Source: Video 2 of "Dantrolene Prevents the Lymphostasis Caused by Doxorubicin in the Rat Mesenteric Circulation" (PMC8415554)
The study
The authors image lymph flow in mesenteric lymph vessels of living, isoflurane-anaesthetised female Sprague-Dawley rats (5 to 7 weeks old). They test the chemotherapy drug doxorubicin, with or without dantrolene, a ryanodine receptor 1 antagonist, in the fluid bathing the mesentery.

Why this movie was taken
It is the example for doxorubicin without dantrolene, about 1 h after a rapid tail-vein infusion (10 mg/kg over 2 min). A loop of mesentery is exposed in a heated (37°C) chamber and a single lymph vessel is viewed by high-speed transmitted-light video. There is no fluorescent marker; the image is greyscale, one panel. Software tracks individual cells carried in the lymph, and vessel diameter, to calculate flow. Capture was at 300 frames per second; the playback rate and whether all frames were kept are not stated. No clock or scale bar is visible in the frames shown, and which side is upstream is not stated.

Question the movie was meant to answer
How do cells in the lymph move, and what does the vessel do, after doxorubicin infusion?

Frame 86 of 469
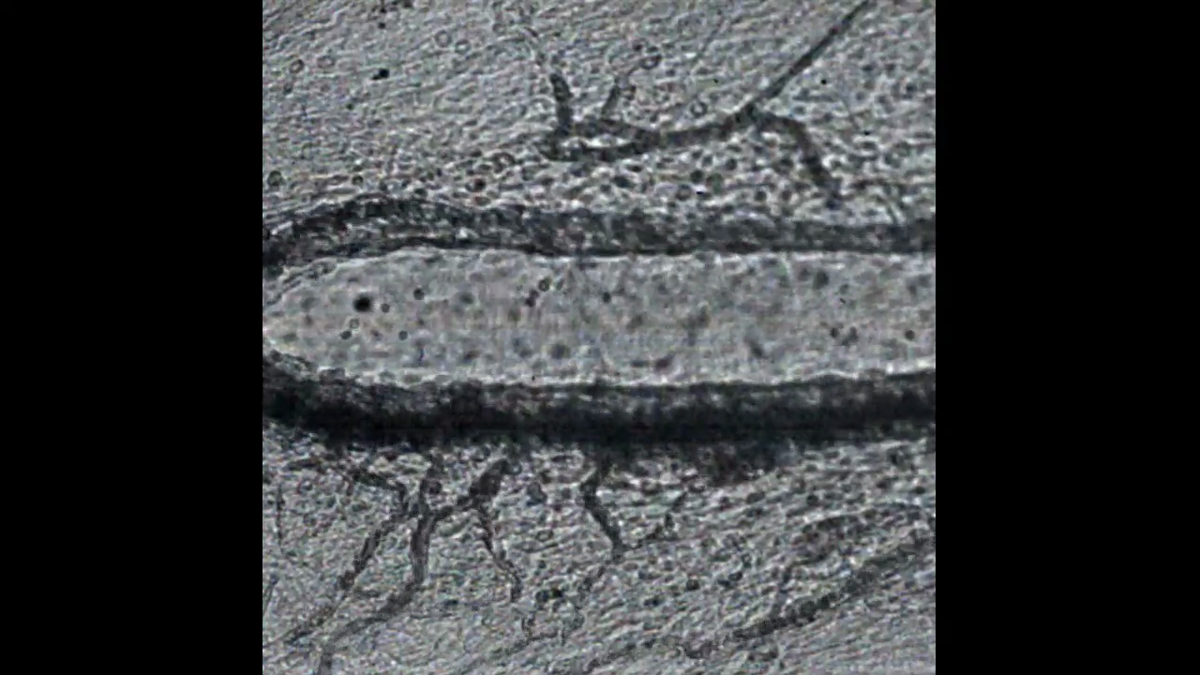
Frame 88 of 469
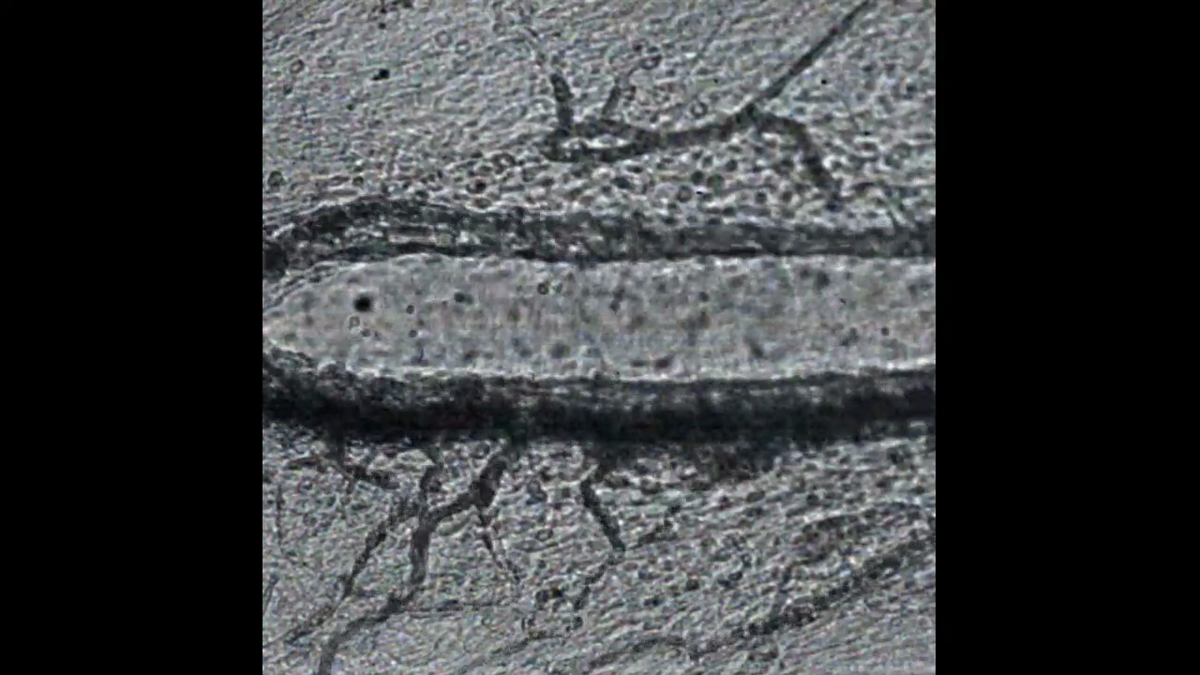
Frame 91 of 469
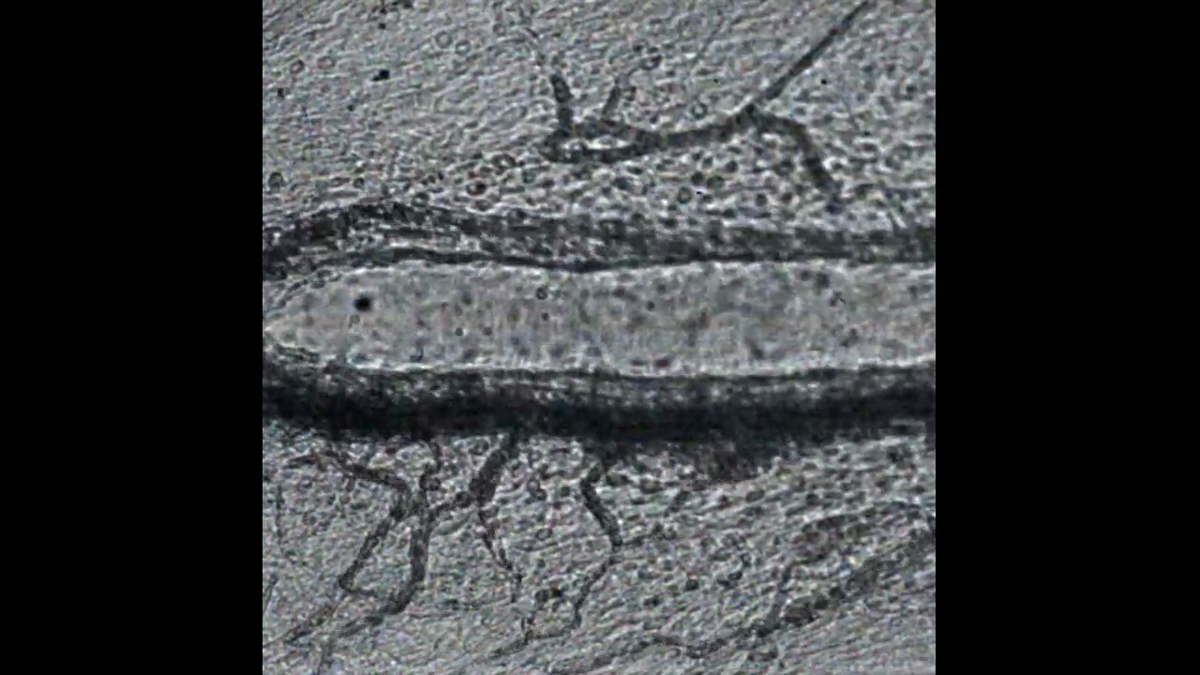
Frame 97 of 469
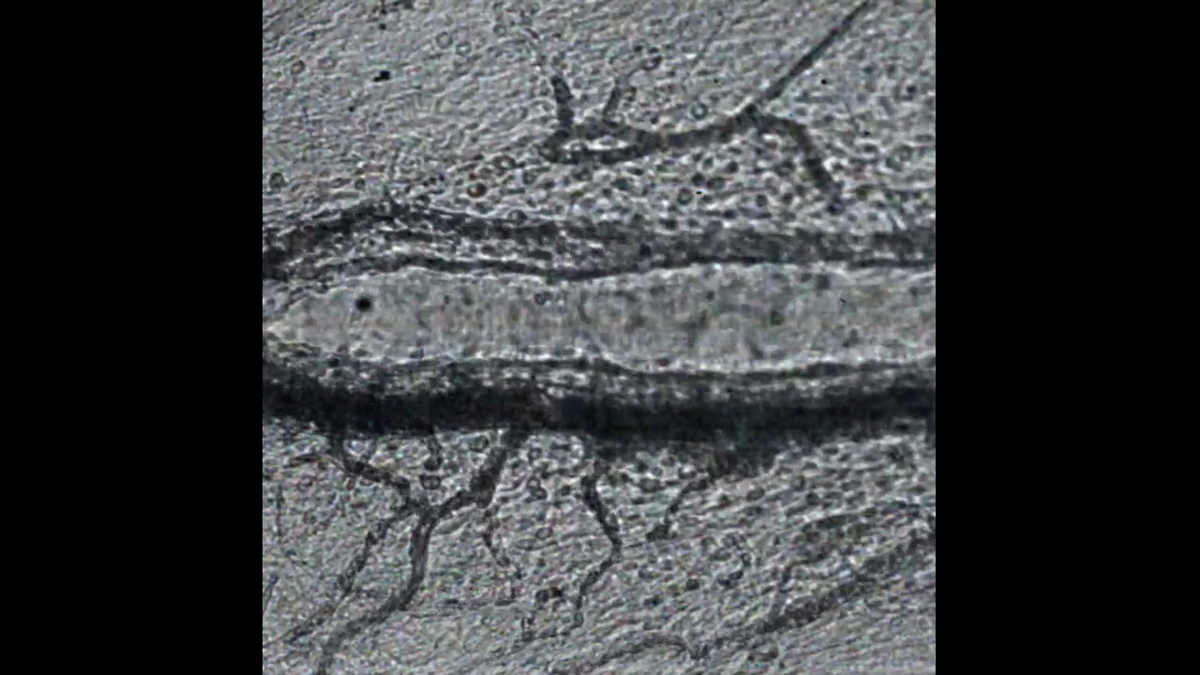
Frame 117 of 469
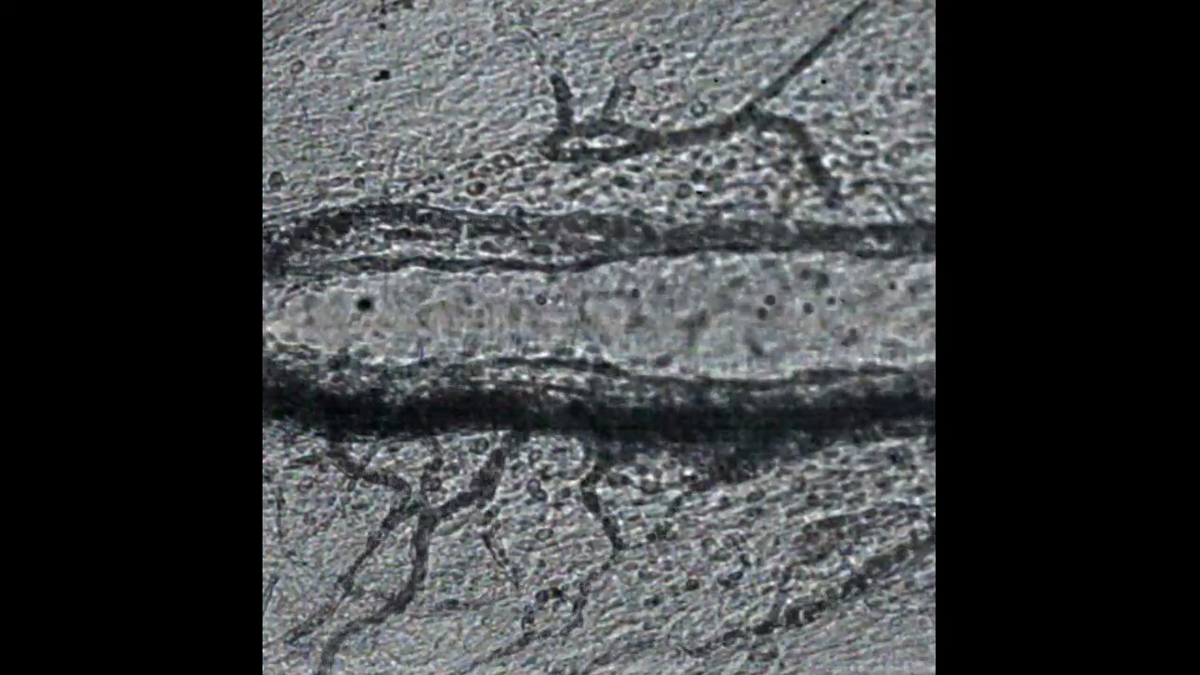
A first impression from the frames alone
The inlet behaves as sealed early in each squeeze, then lets lymph in while the wall is still shortening. Frames show cells near the inlet creeping while those farther along move several times faster, as expected when closing walls supply nearly all the flow. After about seven to nine frames in both beats, cells beside the inlet speed up abruptly and new cells enter, though the lumen is still narrowing. In a standard lymphangion cycle the inlet valve would stay shut through systole, so mid-systolic inflow needs a higher pressure behind. The repeated timing makes chance less likely. No leaflet is seen, so the valve is inferred.

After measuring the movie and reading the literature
Lymph enters a vessel segment mid-squeeze
In both squeezes of one rat lymph vessel, cells near the inlet first creep as if the inlet were shut, then fast flow arrives from behind while the wall is still closing; what holds the lymph back and what releases it lie unseen.

A lymph vessel is a chain of small pumps separated by one-way valves. In the simplest picture, a squeezing segment shuts the valve behind it and ejects only what it holds. The first reader thought this segment starts that way but accepts lymph from behind before the squeeze ends. The flow pattern holds in both beats of this movie, in one vessel. The cause is untested: leaflets, pressure and the upstream segment are not in view.

I tracked the walls and linked cells by hand. At first the near-inlet cells creep: 3 to 9 pixels per frame in the first beat, 0 to 4 in the second, while cells farther along reach 41. If the inlet is sealed, wall closure fixes the mean speed at each place. All 53 early steps (18 and 35) lie at or below 1.93 times that prediction, within the twofold allowed by position in the stream, though some exceed the limit for their height. Later all 16 steps (7 and 9) exceed four times the prediction. Wall motion is smooth and no frames repeat, so skipped frames are not the cause. The wall nearby is only about half closed.

The change is not perfectly sharp. In beat 1 it is graded over frames 88 to 90, and only three tracks span it. Allowing the factor of two, inflow exceeds wall displacement in beat 2 from frame 349 (7 of 7 steps), but in beat 1 only at frame 98, being smaller in all five earlier steps.

Shortening begins on the outlet side about 1.7 frames before the inlet side in both beats. An outlet-first wave could shut the inlet valve, then squeeze the segment behind and reopen it. Yet the inflow begins 4 to 5 frames after local onset, and the backward slip beforehand may be ordinary oscillation. A pressure balance point without a valve, or passive pressure, remains possible.

Repetition is not shown elsewhere. Video1 has one strong beat: cell turnover hints at fast inflow, automatic matching gives near-zero speeds on static specks, no sealed phase is demonstrated, and contraction starts mid-view. Videos 3 and 4 show no comparable squeeze. Doxorubicin's role cannot be judged.

Figure 3, the supplement and the text passages I read do not report this timing. A published model has an intermediate valve close and then open within a contraction, and outlet-to-inlet waves are common in isolated rat vessels. What is new is a measurement of cells and walls together in one living vessel, of an anticipated kind.

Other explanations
1. Cell depth in the velocity profile. Test run: at most a factor of 2, against ratios above 4 in 16 of 16 steps after the switch. Excluded as the cause of the switch; it can explain early scatter.
2. Dropped frames. Test run: wall motion is smooth and no frame repeats. Excluded.
3. No valve, but a stagnation point near the inlet, later pushed on by upstream contraction. No test possible. Against: near-zero early flux at the same narrowing end in both beats, but this rests on one near-inlet cell per beat (A, P). About 0.25.
4. Passive pressure from behind (filling head, breathing) opens the inlet. No pressure record. For: flow oscillates between beats in Video1. Against: the switch follows squeeze onset by similar, not identical, delays in both beats. About 0.25.
5. Doxorubicin-damaged valve. No usable control; the inflow is forward and early inlet flux is small. Not supported.
6. Narrowing alone speeds a steady inflow. Rejected: by the switch in beat 1, area at x=335 has fallen to about 0.63 and at x=475 to about 0.55, while cell A's speed rises about sixfold.

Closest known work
Nearest: PMC10692214 (opened by passages), a three-lymphangion computer model. In its wild-type case valves 1 and 2 close in sequence, valves 3 and 4 open, then valve 2 opens, within a contraction. Same: an intermediate valve shuts early, then opens. Differs: computed, with fast, almost simultaneous contraction. Left as new here: cell speeds and wall volumes measured together in one living vessel.
PMC12148206 (opened by passages): rat mesenteric segments ex vivo, waves biased to retrograde. Same direction; inlet flow not reported in the passages read.
PMC4742072 (opened by passages): network model; cites orthograde and retrograde waves in vivo and delays between segments. No inlet flux measurement seen.
PMC8357335 (abstract only): particle velocimetry in isolated vessels; notes earlier in situ use of lymphocytes as tracers.
PMC6650476 (abstract only): valves open at rest can allow some backflow.
Dixon 2006 (in situ lymphocyte velocity) and Zawieja's conduction work were met only as citations; either could already hold this result.

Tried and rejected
First wall detector (threshold from the centre) caught cells and mottling; replaced by edge tracking.
Automatic displacement matching in Video1 gave best matches near 0 px/frame in the two windows nearest the inlet in many frames from 167 to 178. Taken literally this opposes fast inflow; the view shows static specks and cells changing from frame to frame, so I judged it unreliable in either direction.
Fresh-cell count in Video1: 112 of 251 detections unexplained by small steps at frames 167-184, against 17 of 284 at frames 140-156. This suggests fast transit, but moving wall texture also raises the count: in the main movie it gives 8 of 13 at frame 342, when inflow was not yet fast, and only 1-4 per frame after the switch. It was not used as proof.
Video1 wall onset order is not simply right to left. I did not establish that Video1 is the same vessel.
Videos 3 and 4 were checked for wall motion at one column each: no large contraction, a small diameter change in Video4.
Not run: independent relinking of the fast cells, an error estimate for the wall edges, and tests needing leaflets, pressure or the upstream segment.

